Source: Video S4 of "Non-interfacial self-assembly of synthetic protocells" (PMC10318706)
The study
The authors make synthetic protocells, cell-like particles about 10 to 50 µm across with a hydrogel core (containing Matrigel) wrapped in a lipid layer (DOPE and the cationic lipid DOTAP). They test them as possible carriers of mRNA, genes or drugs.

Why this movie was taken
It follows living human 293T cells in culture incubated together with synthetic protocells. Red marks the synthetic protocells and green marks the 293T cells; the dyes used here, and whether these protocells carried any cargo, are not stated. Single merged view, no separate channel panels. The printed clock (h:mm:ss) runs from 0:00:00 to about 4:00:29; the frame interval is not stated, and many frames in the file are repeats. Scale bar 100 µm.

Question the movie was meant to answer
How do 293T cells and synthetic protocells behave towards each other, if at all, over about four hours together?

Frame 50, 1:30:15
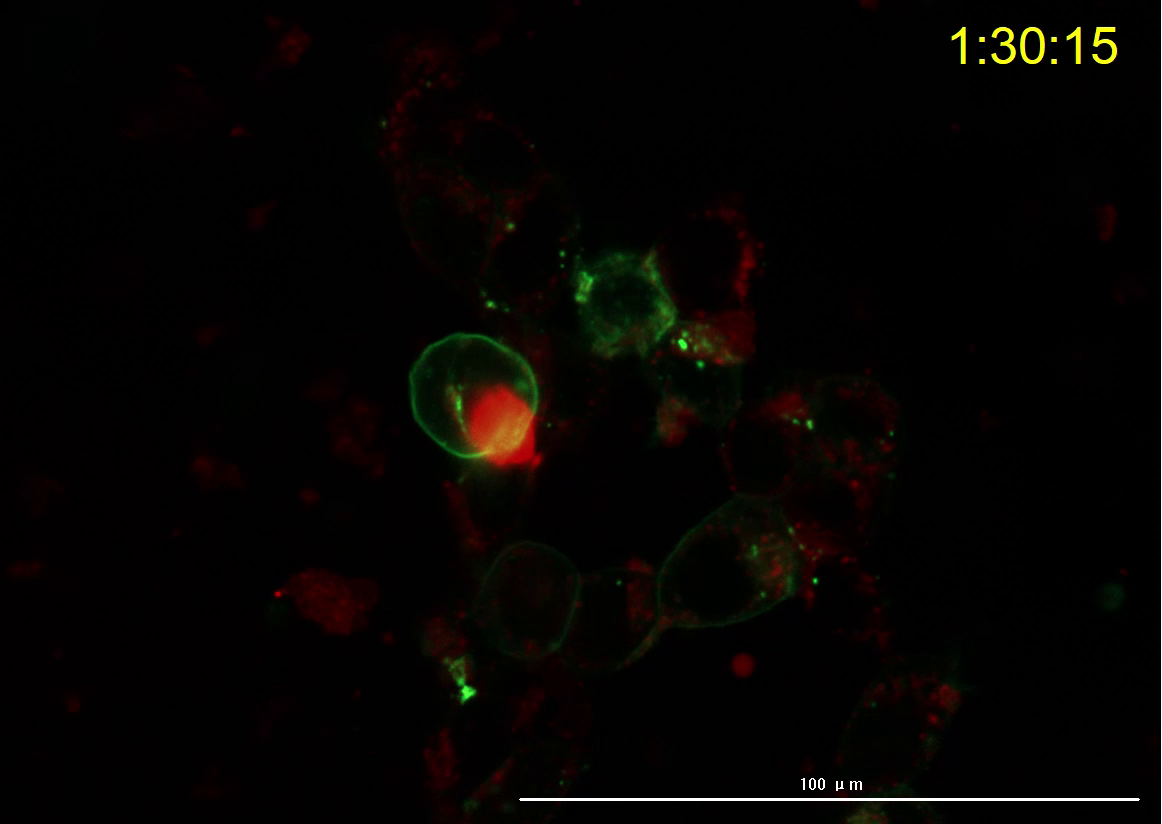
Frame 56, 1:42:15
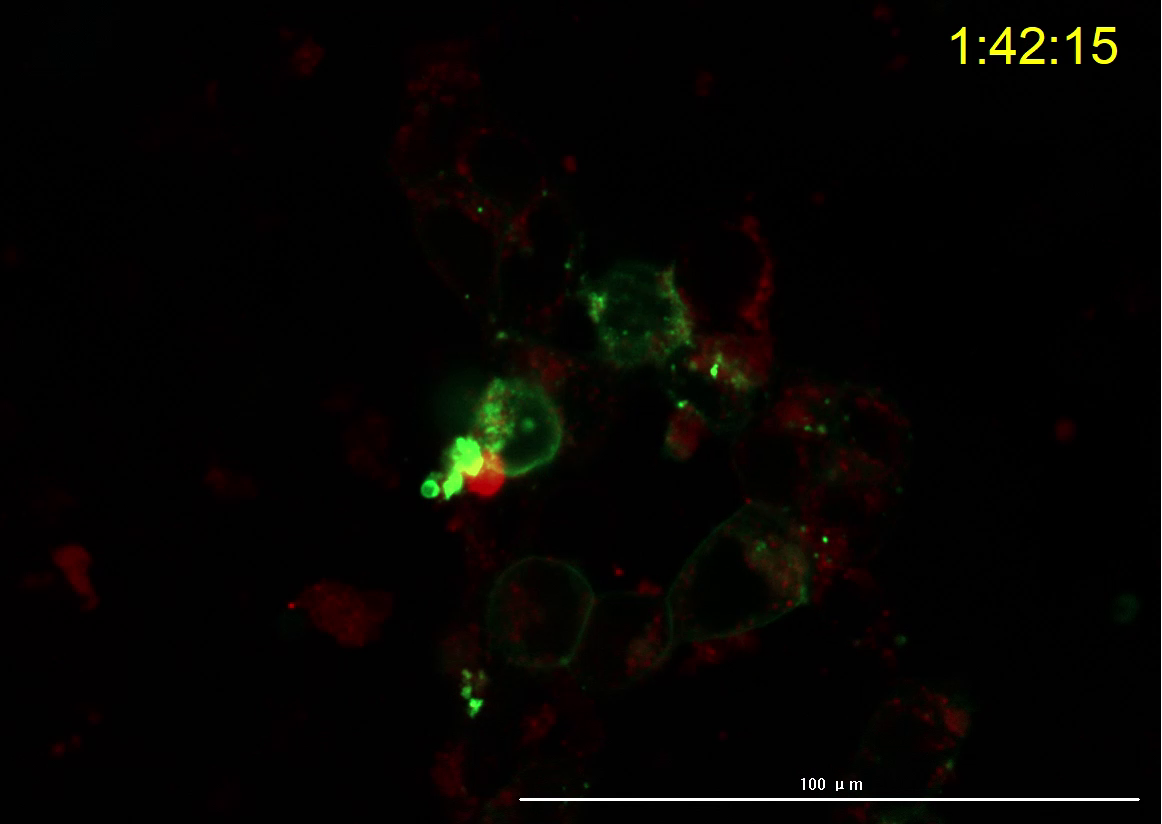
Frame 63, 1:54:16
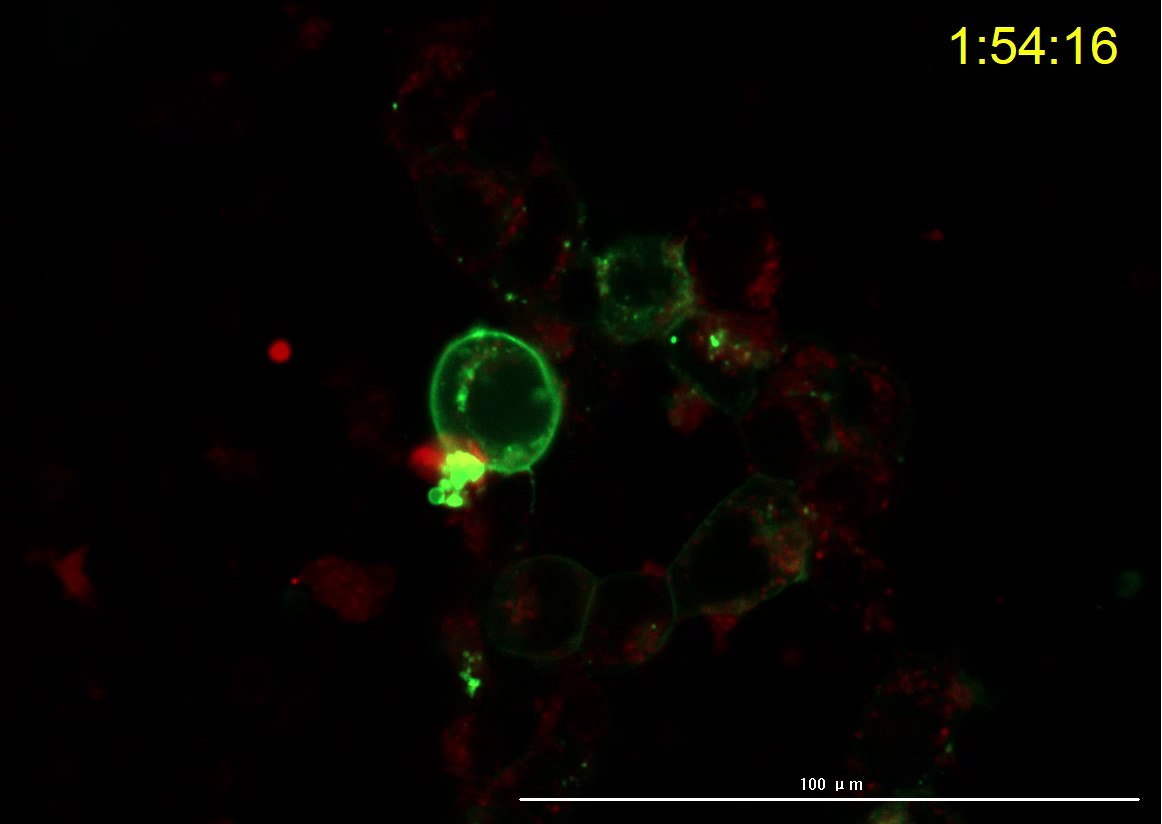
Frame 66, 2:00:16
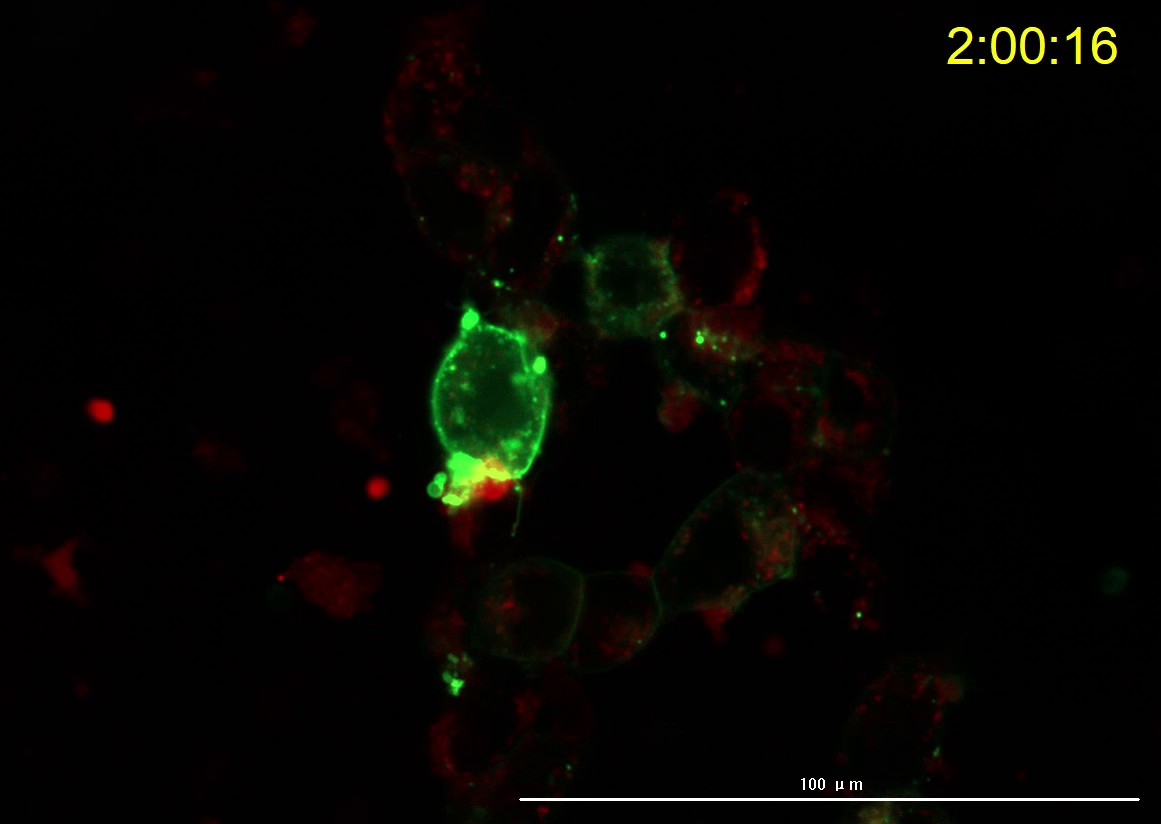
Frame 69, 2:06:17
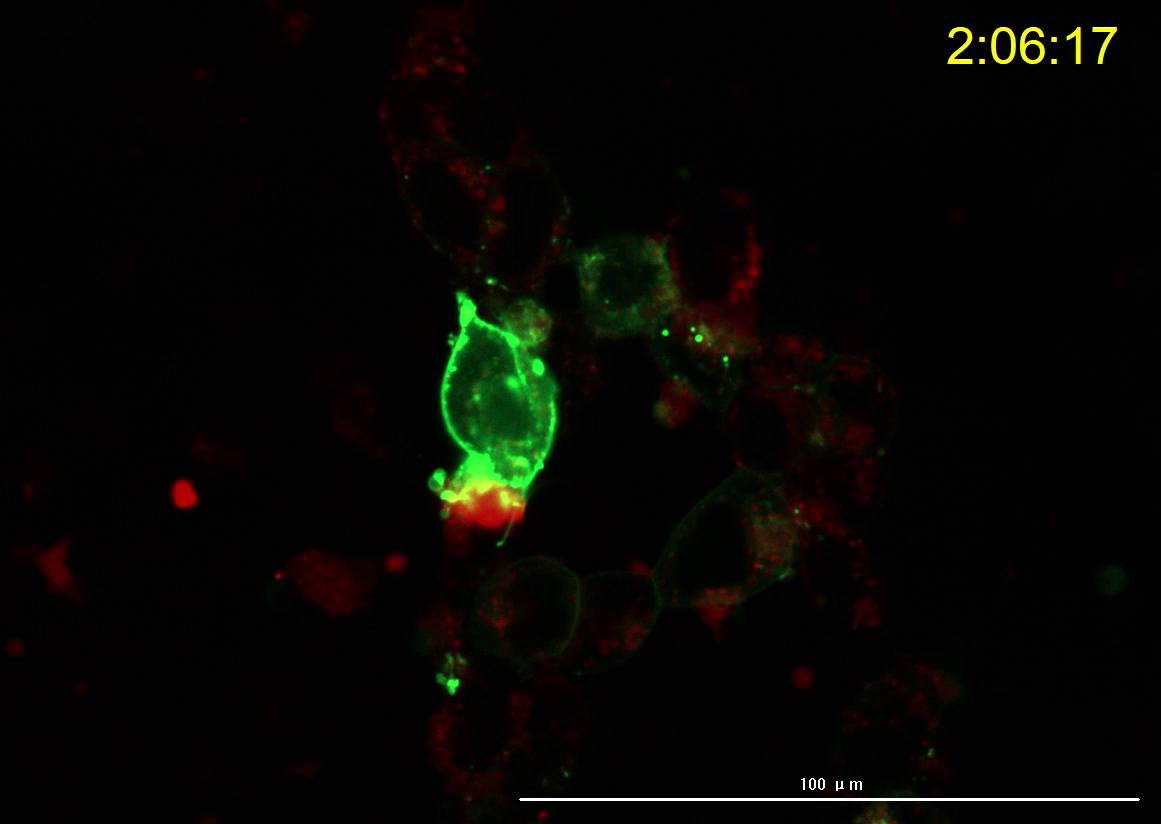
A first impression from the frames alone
Cell-marker brightening begins at the protocell contact, then appears in the rim and interior of that one cell. Seen: at 1:30 the cell is dim and smooth. At 1:36-1:42 intense marker-rich vesicles appear at the contact while the cell body is only moderately bright. The rim becomes strong at 1:54, and granules and the interior fill from 2:00 to 2:42, leaving a dark disc that is presumably the nucleus. Neighbours stay dim. Known: lipophilic dyes stain internal membranes strongly once the plasma membrane is permeable, and cationic lipids can disturb membranes. Inference: the contact may be where the membrane is breached or where dye or membrane enters, with the whole cell filling afterwards. The order separates this from uniform swelling or general dye uptake, and would make one adherent particle a local route to injury. Continued membrane uptake in a living cell remains possible.

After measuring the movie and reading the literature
Cell with attached protocell blisters, then brightens
In one human cell with a synthetic particle stuck to it, a large blister collapsed and intensely labelled vesicles appeared beside the particle, and within the next half hour the cell's edge and interior brightened together, which fits membrane injury but is a single cell with no test for cell death.

One 293T cell has a large red protocell against it from the first frame. The first reader said green marker brightened at that contact, then in the rim, then inside. The first step holds; the rest is weaker. This is one cell of one, and the decisive tests (an impermeant nuclear dye, a leaking cytosolic protein, an encoded membrane marker, cells without protocells) do not exist in the file.

What is seen: from 1:18 a large smooth blister grows. At 1:36 it retracts and saturated vesicles appear beside the protocell, 0 clipped pixels becoming 353 and then 1404 by 1:48. At 1:36 the opposite rim has not changed. It is brighter by 1:54, but 1:42 and 1:48 are blurred and the field jumps at 1:42, 1:48 and 2:00, so the lag is between 6 and 18 minutes. None of 6 neighbour regions brightened more than 1.35-fold between 1:30 and 2:24, while the target rose at least 4.9-fold.

What went against the account: rim does not clearly lead interior. By 2:06 the integrated rim is up 1.7-fold and the interior median 3.8-fold. The interior also rose at 1:42-1:48 and fell back by 1:54. There is no wave around the rim, and the far sector is brightest at 1:54. The contact was already green at time zero, where a free protocell reads zero. The cell was already the brightest in the field.

Shape gives indirect help. The cell is swollen and round at 1:54, then turns concave as its inside fills. By established knowledge, blistering, swelling, lost turgor and labelled inner membranes suggest membrane injury. I put barrier failure at about even odds, and entry at the protocell contact at about one in four: collapsed blister membrane or a repair cap would look the same. A cell sick from the start, living membrane uptake and respreading, and section changes remain alternatives.

No other movie can test it: four opened, none with live cells over time. The paper prints four stills in Fig. 3g and reads them as the protocell attempting to enter, without discussing brightening or injury; Fig. 6 is a fabrication scheme.

The behaviour is familiar. Cationic histones give FM1-43 hot spots that spread until the cytoplasm fills around an unstained nucleus (PMC12338662). DOTAP:DOPE liposomes fuse with HEK cells and permeabilise some at high dose (PMC11947515). What is left is a new setting, a single uncontrolled case, useful as a caution about reading 'entry'.

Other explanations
1. Living-cell membrane uptake, shedding and respreading, about 20%. For: tethers, elongated shape after 2:00, granules visible at 1:36 before the rim. Against: blister and swelling, little later movement, dark disc also rises (p10 22 to 120).
2. Cell already sick or dying before filming, protocell only adherent, about 20%. For: brightest cell with an irregular bright end at time 0. Against: large changes begin only at 1:18. No protocell-free control exists.
3. Section change or another bright cell entering the plane, about 10%. For: field jumps at 1:42, 1:48, 2:00; transient interior rise at 1:42-1:48. Against: vesicles at 1:36 precede the jumps and the later rise continues for most of an hour; neighbours do not brighten with the jumps.
4. Green material supplied by the protocell: unlikely as main source, because a free protocell reads zero green (one measured). Unlabelled lipid fusion into the membrane is not excluded.
5. GFP from carried mRNA: unlikely; the signal is membrane/vesicular and saturates in one 6-min step.
6. A phosphatidylserine-binding label reporting lipid scrambling: not excluded, since the dye is unstated.

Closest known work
Nearest: PMC12338662 (opened, passages), cationic histones on endothelial cells with FM1-43. Same: blebbing, shed vesicles, dye uptake that 'originated from subcellular regions within a single cell then spreads', outer to internal membranes, cytoplasm filled with nucleus unstained, only a subset of cells. Differs: soluble protein, known dye, many cells.
PMC11947515 (opened, passages), DOTAP:DOPE liposomes on HEK cells: fusion with the plasma membrane, all-or-none permeability in some cells only at high dose (500 uM lipid), bright internal puncta with a membrane probe. Same lipids and cell family; differs: many small liposomes, no local sequence around one particle.
PMC6669649 and PMC4302650: openings seen only, not opened.
Left as new: only the setting, one cell-sized cationic protocell on one cell with a blister and a vesicle burst beside it. Limited searches found no such report.

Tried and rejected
Contact-to-far wave along the rim: not seen. Rim before interior: not supported by integrated rim signal. Protocell core as green source: a free protocell reads zero; the 16-23 in a check was scale-bar overlap. Zero drift in a check: invalid, locked on the scale bar; redone in a check. An 18-min rim delay: narrowed to 6-18 min because 1:42-1:48 are blurred. Dark-disc shrinkage as nuclear condensation: threshold-dependent (6.4-11.9 um), not claimed. Body masks for frames 17 and 60 in a check failed and are unused. GFP expression: wrong place and too fast.

